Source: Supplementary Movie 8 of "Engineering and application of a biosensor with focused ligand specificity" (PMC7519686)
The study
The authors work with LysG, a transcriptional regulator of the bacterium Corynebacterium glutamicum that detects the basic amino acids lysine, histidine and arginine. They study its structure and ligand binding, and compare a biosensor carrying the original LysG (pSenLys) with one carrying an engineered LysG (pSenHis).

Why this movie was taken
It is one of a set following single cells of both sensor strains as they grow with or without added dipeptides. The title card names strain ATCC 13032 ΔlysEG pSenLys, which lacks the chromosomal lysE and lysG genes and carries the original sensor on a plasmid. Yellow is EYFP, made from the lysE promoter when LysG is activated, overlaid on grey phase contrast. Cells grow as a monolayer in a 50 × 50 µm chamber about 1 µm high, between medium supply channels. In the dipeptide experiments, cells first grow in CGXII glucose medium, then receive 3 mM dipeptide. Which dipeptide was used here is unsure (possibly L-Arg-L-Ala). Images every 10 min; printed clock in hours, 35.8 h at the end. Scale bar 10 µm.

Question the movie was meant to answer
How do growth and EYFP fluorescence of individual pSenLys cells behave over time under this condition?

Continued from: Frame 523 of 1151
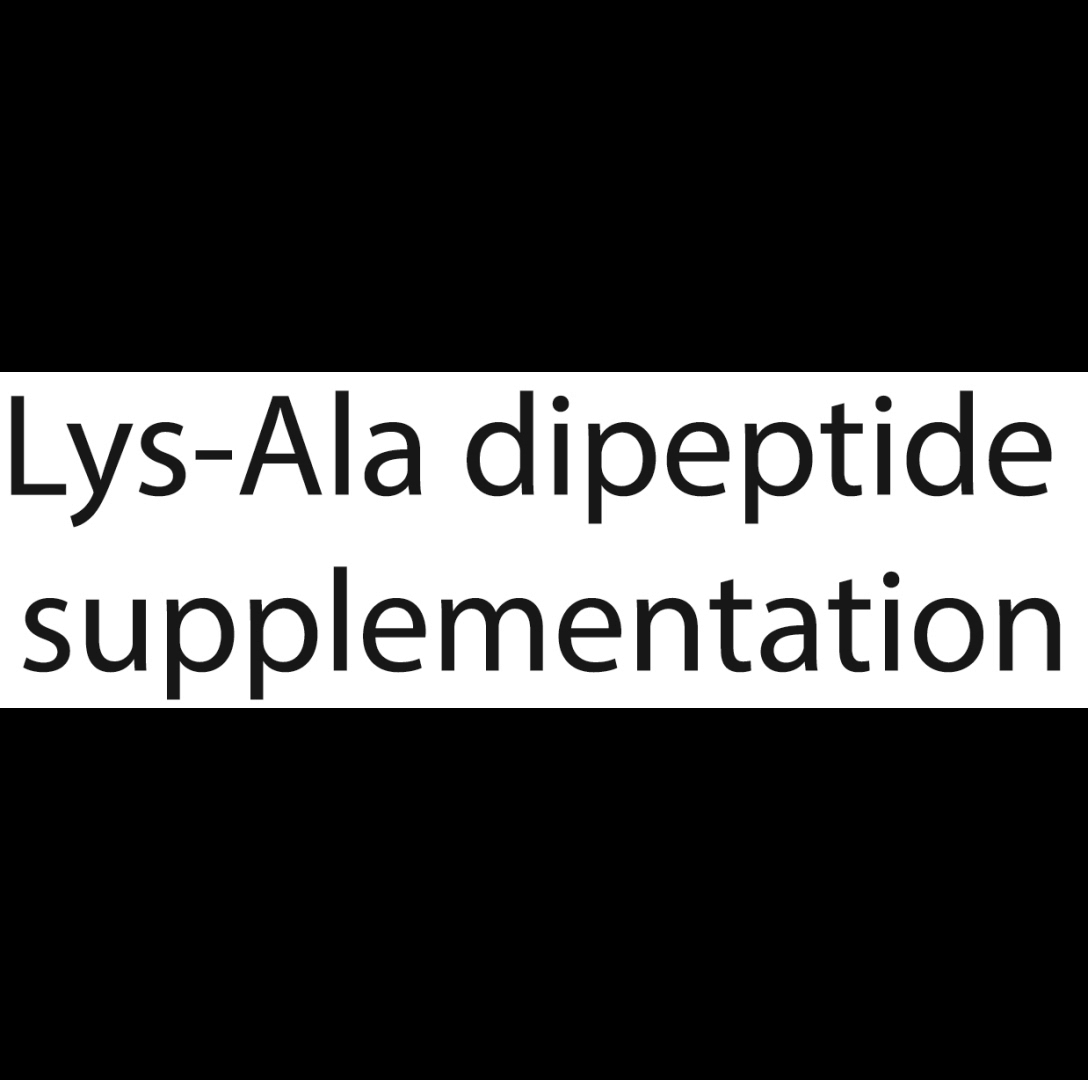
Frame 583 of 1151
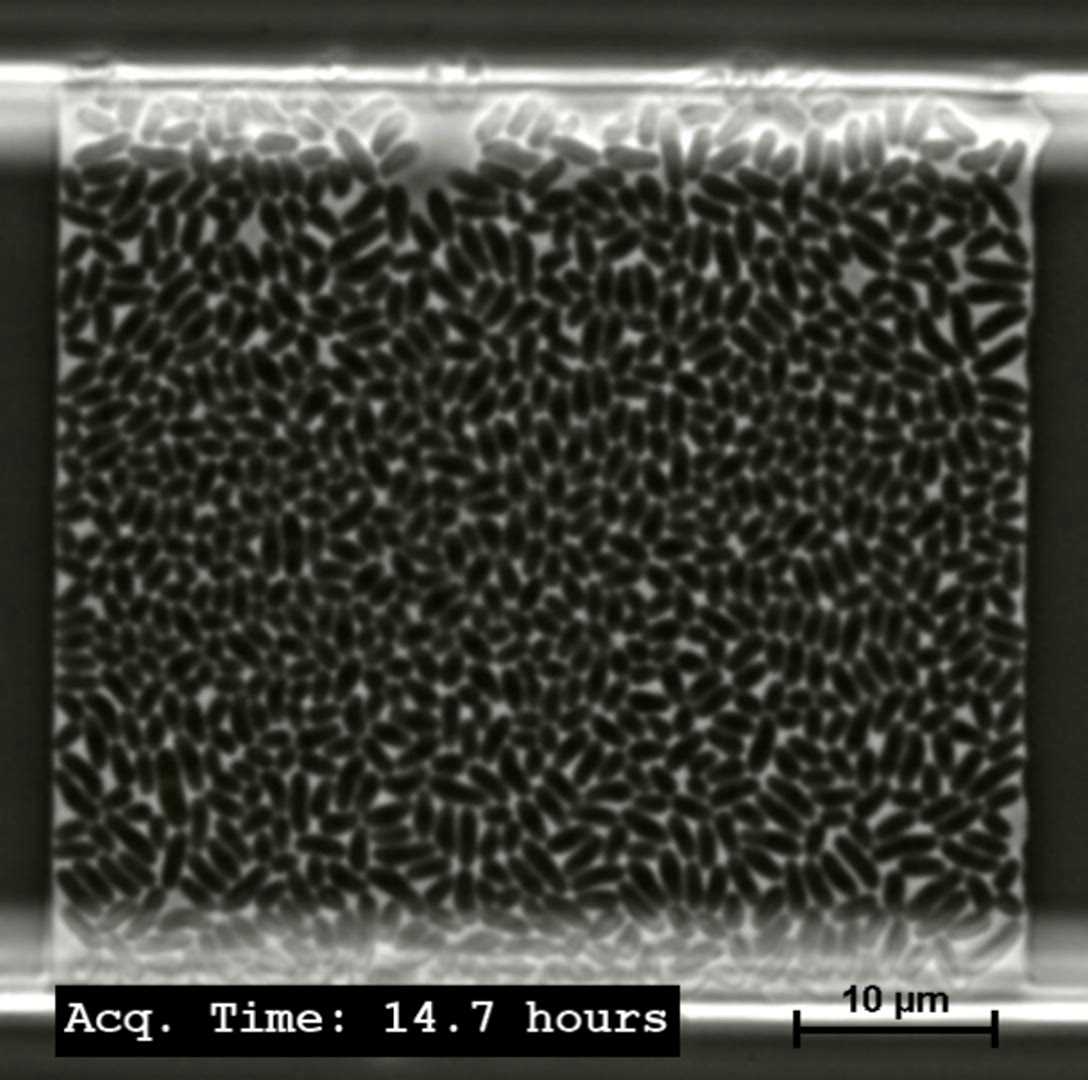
The population has not yet had time to respond: the clock still reads 14.7 h, as in the last view before the title, so this is the starting state for the Lys-Ala challenge. Nearly all cells remain without visible EYFP, and the few faint ones, including the unusually long cell near one side wall, already had their signal. LysG is therefore not detectably activated across the population at the switch.

A delay is expected even once peptide arrives, because cells must import and cleave it, build up lysine, transcribe and translate EYFP, and then let the chromophore mature, a step that needs oxygen. If the short cells midway between the channels are short of oxygen, their EYFP could lag for that reason too, so a later response near the channels would not by itself prove that peptide reaches those cells first.

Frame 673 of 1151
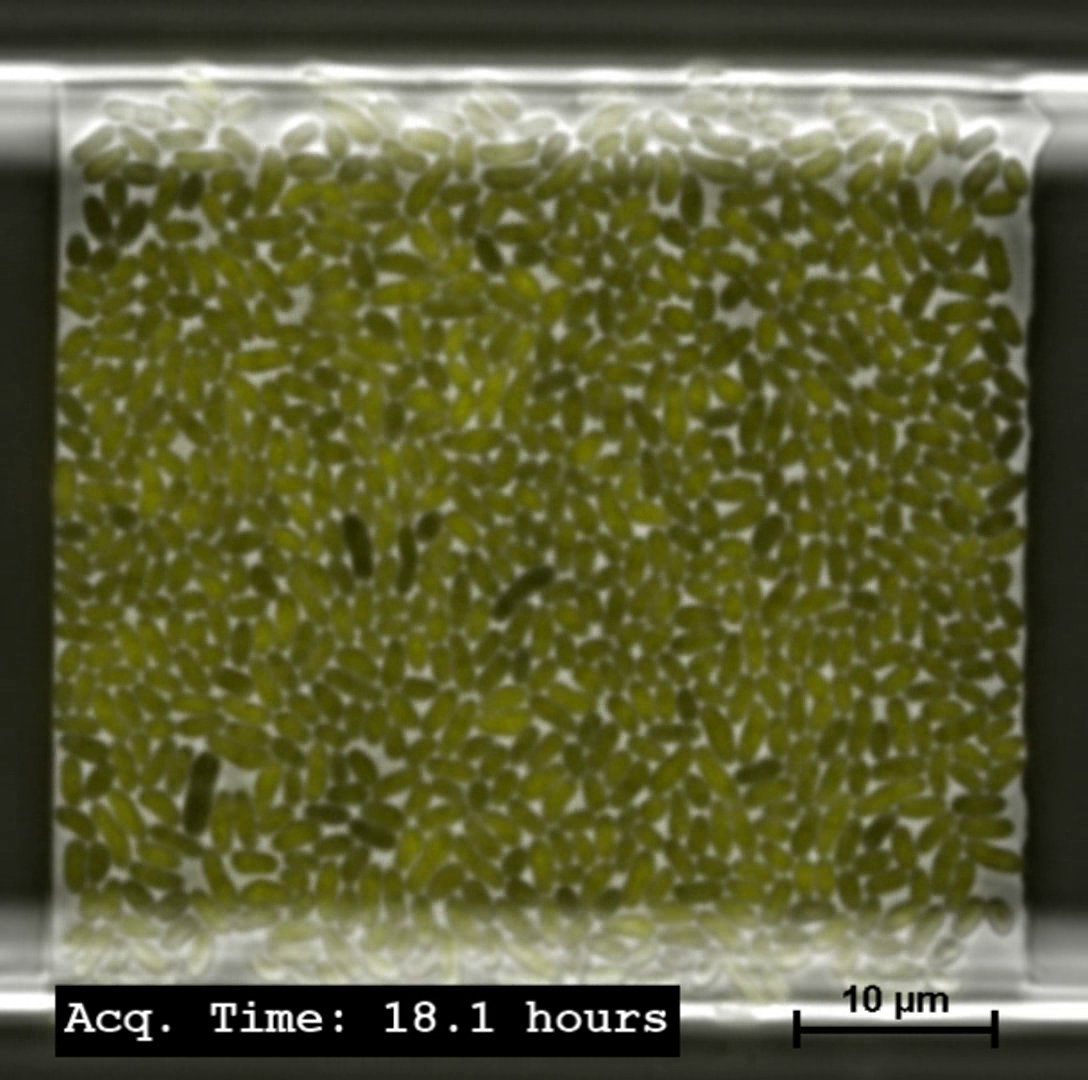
Nearly the whole population has now switched on the lysE promoter, as expected if Lys-Ala is imported, cleaved and trapped as lysine that activates LysG. EYFP is still near background at 16.1 h, faint by 16.4 h, and climbs steeply to 18.1 h, a lag that fits uptake, expression and chromophore maturation.

My prediction that cells near the channels would respond first is not supported: signal rises almost equally at every depth until about 17.4 h, and interior cells then become some of the brightest, so peptide and enough oxygen for maturation reach the middle. Interior cells have also become plumper. A strip beside one channel empties by 16.1 h and is nearly closed by 16.8 h; this is faster than a cell cycle, so crowded neighbours probably spread into the space, and the refilling says little about growth.

A few cells, several unusually long, stay dim. The long one by the side wall has neither lengthened nor divided since 14.7 h, so its earlier faint EYFP was probably undiluted reporter in a dormant cell that makes little new protein. In other dim cells, low plasmid copy or poor uptake is also possible.

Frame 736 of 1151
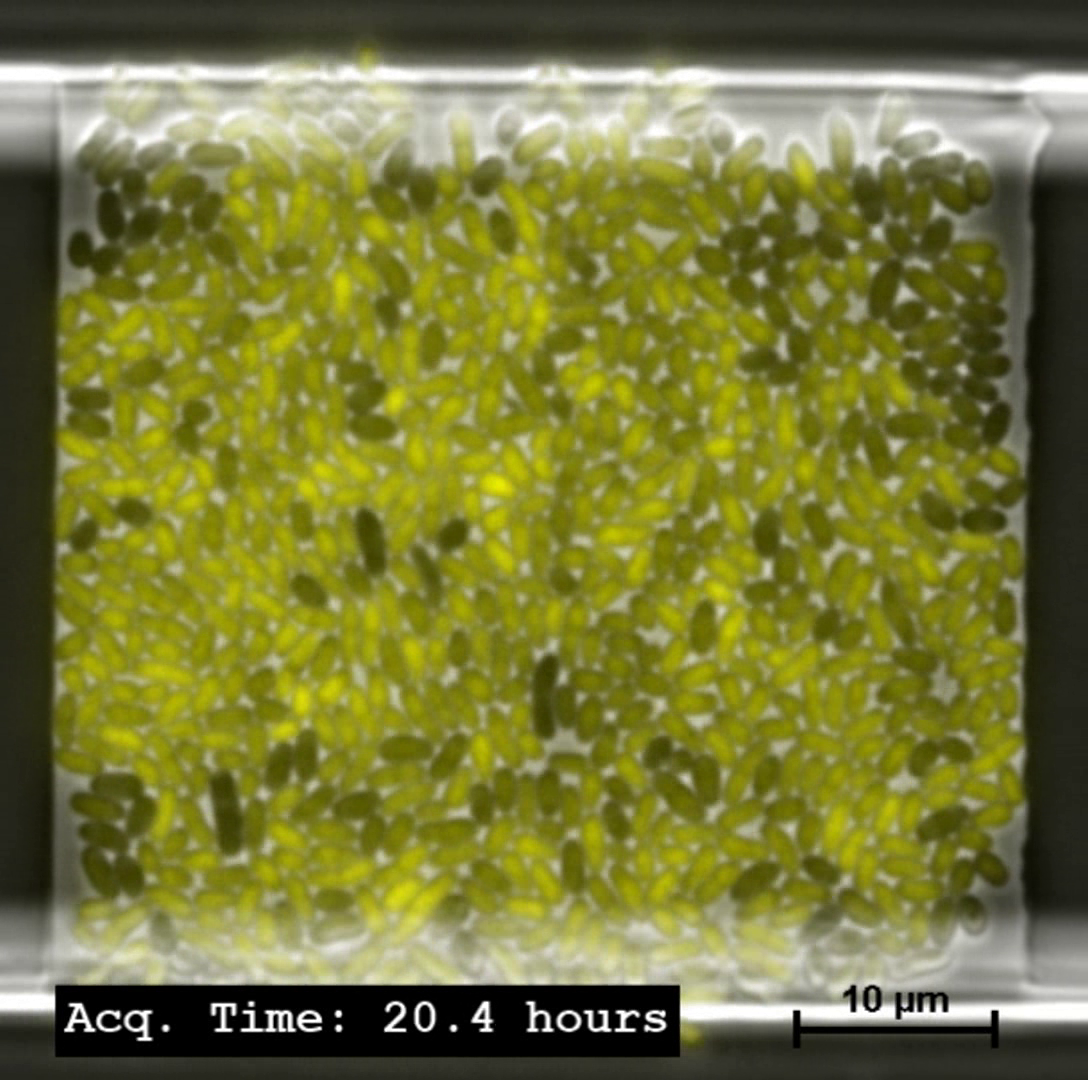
The population is splitting into two sensor states. Most cells keep LysG active and make EYFP faster than growth dilutes it, as expected if lysine stays trapped without LysE. Their mean signal climbs at a steady rate until about 19 h and then more slowly. A minority stays near its 18.1 h level, so it stands out mainly because its neighbours pull ahead. These cells are not simply unresponsive: one at the side wall brightens as fast as its neighbours until about 17.8 h, then is nearly flat from 18.4 h.

Many of these dim cells are plump and phase-dark, and they sit in groups of two to a dozen or more, especially in the corners and along one side wall. A normal start followed by a stall fits a high lysine load shutting down protein synthesis better than weak peptide uptake or a missing plasmid. Sisters stay adjacent in a monolayer, so the grouping could reflect a shared fate, or a shared local exposure. Whether these cells go on dividing would help separate arrest from simply weaker expression.

Bright cells now also reach both channels. The unusually long cells are carried along without lengthening or brightening much, supporting dormancy.

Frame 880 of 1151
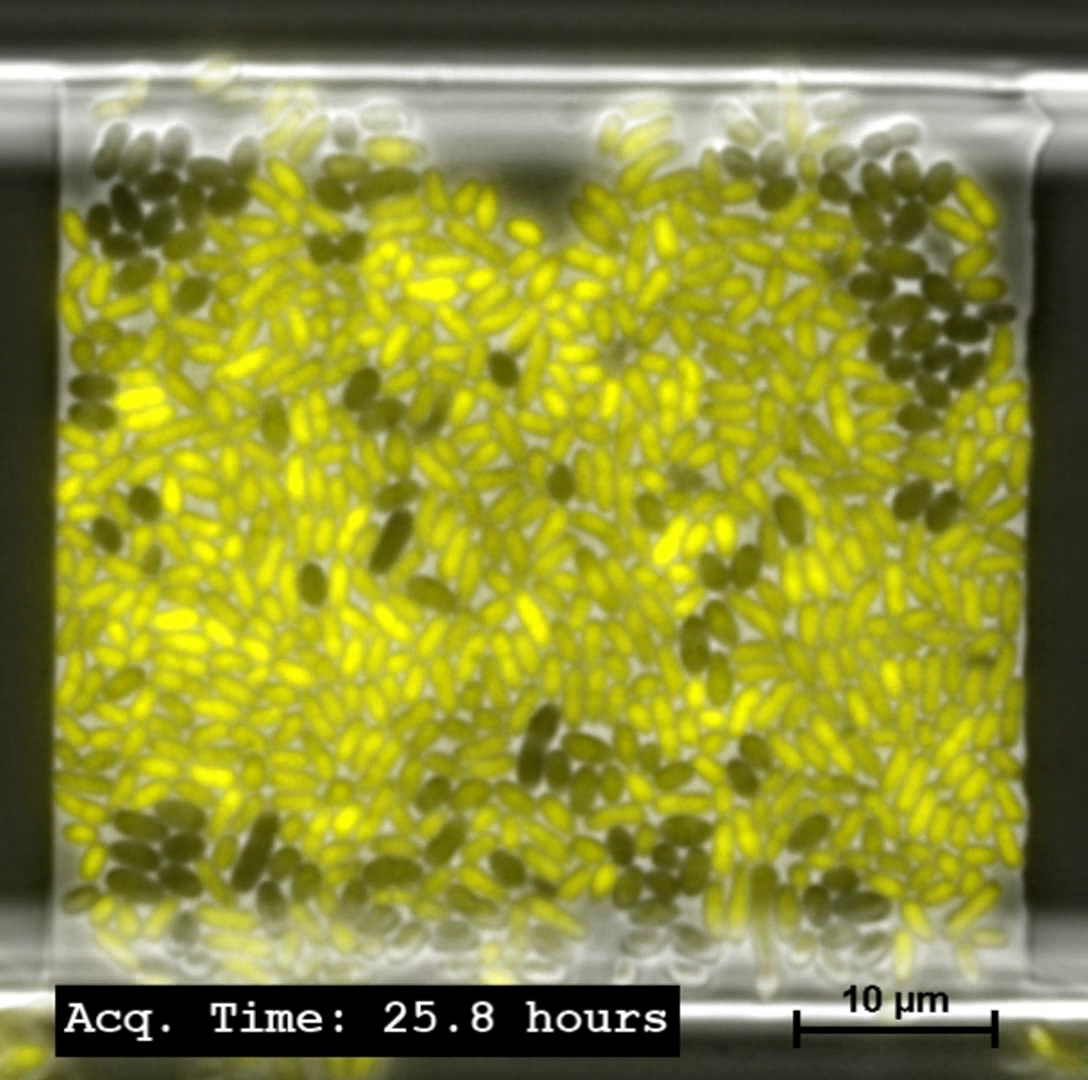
The two sensor states now coincide with two growth states. Cells with active LysG keep growing and dividing: one very bright rod at 21.4 h lengthens by 22.1 h, is pinched at 23.1 h and is two cells by 23.4 h, and one daughter divides about 2 h later. Bright cells have become slimmer rods and more intense overall, so EYFP synthesis still outpaces dilution. Dim cells stay plump; a pair by the side wall and several lone cells show no division over five hours, and the long cells merely shift and turn.

Arrest from excess lysine fits best, with protein synthesis probably failing before much EYFP accumulated. In companion chambers, similar plump dim cells appear in this strain with Arg-Ala but not with His-Ala, and also in the pSenHis strain given Lys-Ala, which makes little EYFP. The arrest therefore seems to follow lysine or arginine loading rather than LysG activation or reporter production.

Some arrested cells do not survive: a plump interior cell shrivels between 23.4 and 23.8 h and leaves a grey remnant that drifts among its neighbours. Others are pushed outward or diluted by dividing neighbours. They persist mainly near the channel mouths and corners, where higher peptide exposure or sluggish outflow could explain them. Why most cells tolerate the load without LysE remains open; lower uptake or leakage is possible.

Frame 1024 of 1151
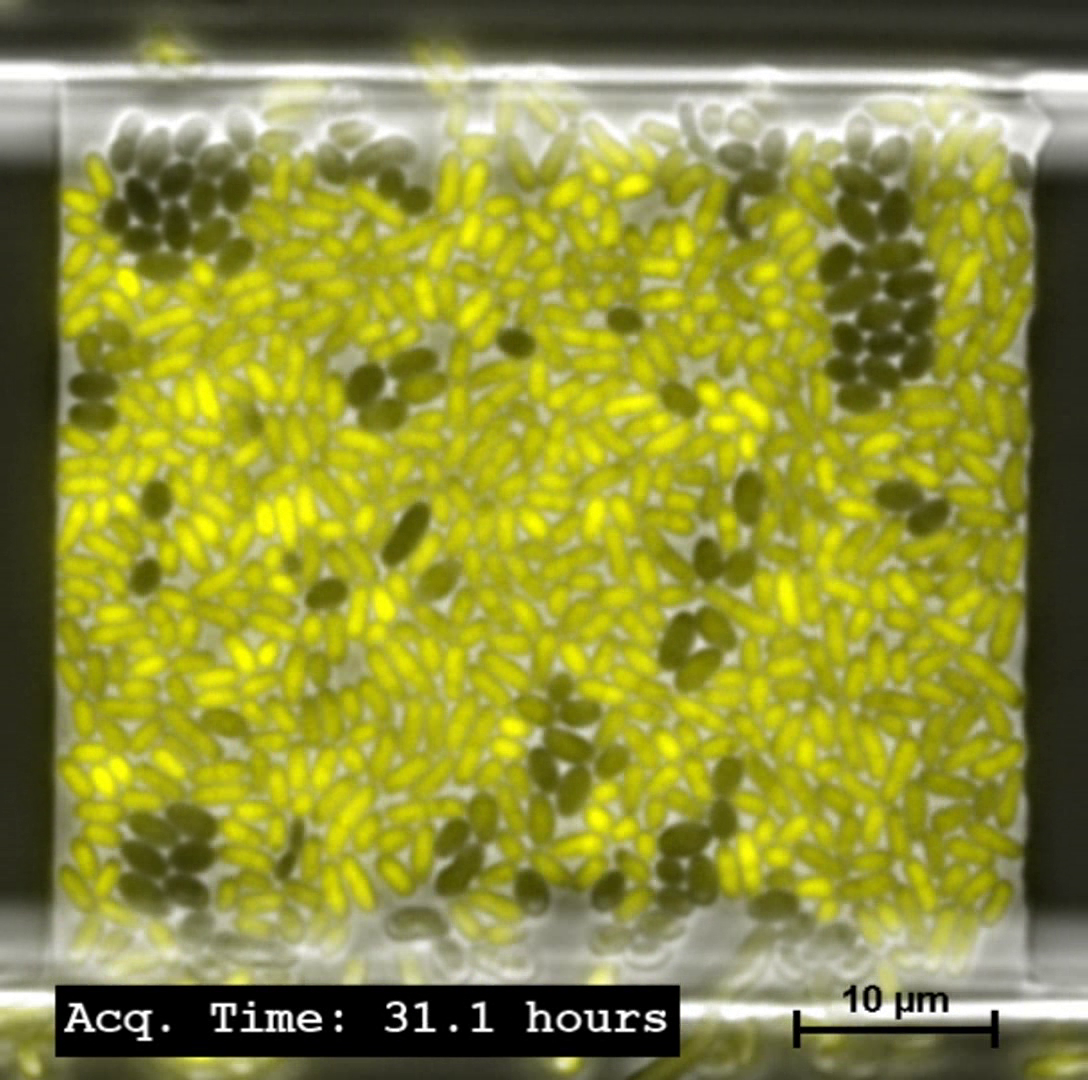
The growing cells have reached a roughly steady sensor state. Their EYFP still creeps up until 26.8 h, drops by about a tenth by 27.4 h, then holds or rises slightly to 31.1 h. The drop occurs at the same clock time in companion His-Ala chambers, so it probably reflects imaging or supply rather than a smaller lysine pool in these cells. Synthesis is now roughly balanced by dilution, with LysG probably still active on a sustained pool. Cells are still growing, because a gap at one channel mouth has refilled by 26.8 h and bright neighbours keep being replaced. Isolated brighter cells still point to variation in expression.

Arrested cells neither divide nor brighten for another five hours. The pair at the side wall and the long interior cell barely move while bright cells flow past, whereas the long cell near the opposite wall is probably pushed into the channel mouth by 27.4 h. Many of the rest seem held in place, perhaps because swelling wedges them in a chamber only about 1 µm high. Most keep sharp, phase-dark outlines and so look intact. Thin, bent dark cells appear sporadically among the bright ones from 26.1 h; they could be collapsed cells like the remnant seen earlier, but their origin is not caught.

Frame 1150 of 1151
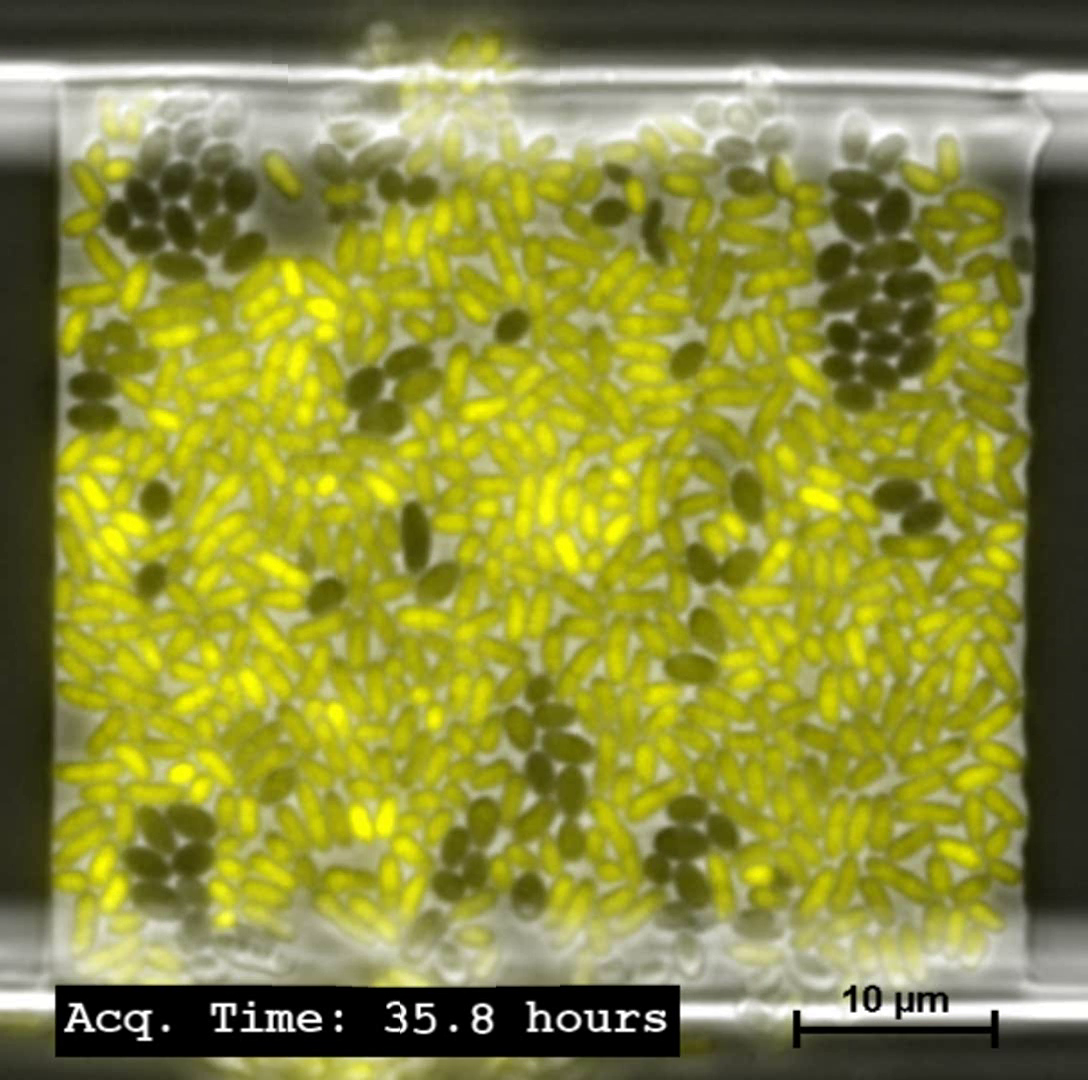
Growing cells hold the same steady state to the end: about 21 hours after the Lys-Ala switch, EYFP synthesis still roughly balances dilution, with only about a tenth of variation, so LysG probably stays active on a sustained lysine pool. Growth continues, because gaps at one channel mouth open and refill repeatedly as bright rods stream outward and are replaced. Brighter cells remain scattered, as cell-to-cell variation in expression would predict.

Arrested cells neither recover nor divide, and they can still be lost. The pair at the side wall stays put and the long cell only turns. In an interior ring of three, one dark, plump cell collapses between 32.4 and 32.8 h, leaving a grey smear beside two unchanged neighbours; its abrupt loss in place fits lysis rather than outflow. Wedging is not absolute: one lone plump cell is carried about 5 µm toward a channel. Whether the remaining cells are alive would need a viability stain or peptide washout.

A thin, bent dark cell appears in the interior at 34.4 h and drifts to a channel mouth by 35.4 h. It could be the remnant of an arrested cell or a growing cell that lost its EYFP; its origin is not seen.

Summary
In *C. glutamicum*, LysG senses basic amino acids and normally switches on the exporter LysE. These cells lack LysE, and plasmid-borne LysG drives EYFP instead. On glucose medium the founders doubled roughly every 1.4–1.8 h to 5.4 h, filled the chamber by about 13 h and spilled into the channels. EYFP stayed near background, so basic amino acid pools were probably low.

After the switch to Lys-Ala at 14.7 h, EYFP appeared by 16.4 h and climbed steadily to about 19 h, then more slowly. This fits peptide uptake, cleavage and trapped lysine activating LysG, though the movie does not measure lysine. The same strain given Ala-Ala in a companion movie stays faint, so the lysine part of the peptide is probably needed.

By 20.4 h the population had split. Most cells brightened, became slimmer and kept dividing; from about 26 h their EYFP held roughly level, as expected when synthesis balances dilution. A minority stayed dim, plump and undivided. Some were pushed out, a few collapsed, many remained at 35.8 h, and none was seen to recover.

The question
After Lys-Ala addition, most pSenLys cells switch on EYFP within about two hours and go on growing, while a minority arrests with little EYFP. The movie answers the question clearly for fluorescence: cells are dark at 5.4 h (frame 268) and almost all still dark at the switch (frame 583), then nearly all respond by 18.1 h (frame 673), split by 20.4 h (frame 736) and hold a plateau to 35.8 h (frame 1150). A drop of about a tenth near 27 h is shared with companion chambers and is probably not biological.

It answers only partly for growth, because cells leaving the full chamber hide division rates and complete lineages; one bright rod's daughter took about 2 h to divide. Similar plump dim cells appear with Arg-Ala but not with His-Ala in the same strain, and no similar swelling is evident with Ala-Ala. Lysine or arginine overload is therefore the likely cause, although each condition is a single chamber and some come from separate runs.

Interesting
Dim cells are swollen and arrested, often in groups. One followed at the side wall lit up with its neighbours until about 17.8 h and then stalled, which argues against a missing plasmid or failed uptake and fits lysine stopping protein synthesis. The pSenHis strain given Lys-Ala also has plump dark cells despite little EYFP, so reporter production is unlikely to be the burden. The link between dimness and arrest is clear; why only some cells arrest, and whether relatives share this fate or a local exposure, is uncertain. Lineage tracking, a constitutive marker and peptide washout would test it.

Some arrested cells die: one shrivels at about 23.8 h and another collapses by 32.8 h, each leaving a grey remnant. The collapses are clear; membrane rupture is my inference. A viability stain would settle it.

Growing cells were plumper around 18 h, then slimmer. They may have adapted by reducing uptake or leaking lysine by another route, or a tolerant subset may have replaced the rest. I am moderately sure of the shape change and unsure of the mechanism. Tracking cells, measuring lysine and rechallenging or sequencing survivors would help.

Before peptide, cells midway between the channels became short. Nutrient or oxygen depletion and crowding pressure are both plausible. The pattern is fairly clear; varying flow, oxygen and chamber length should separate them.

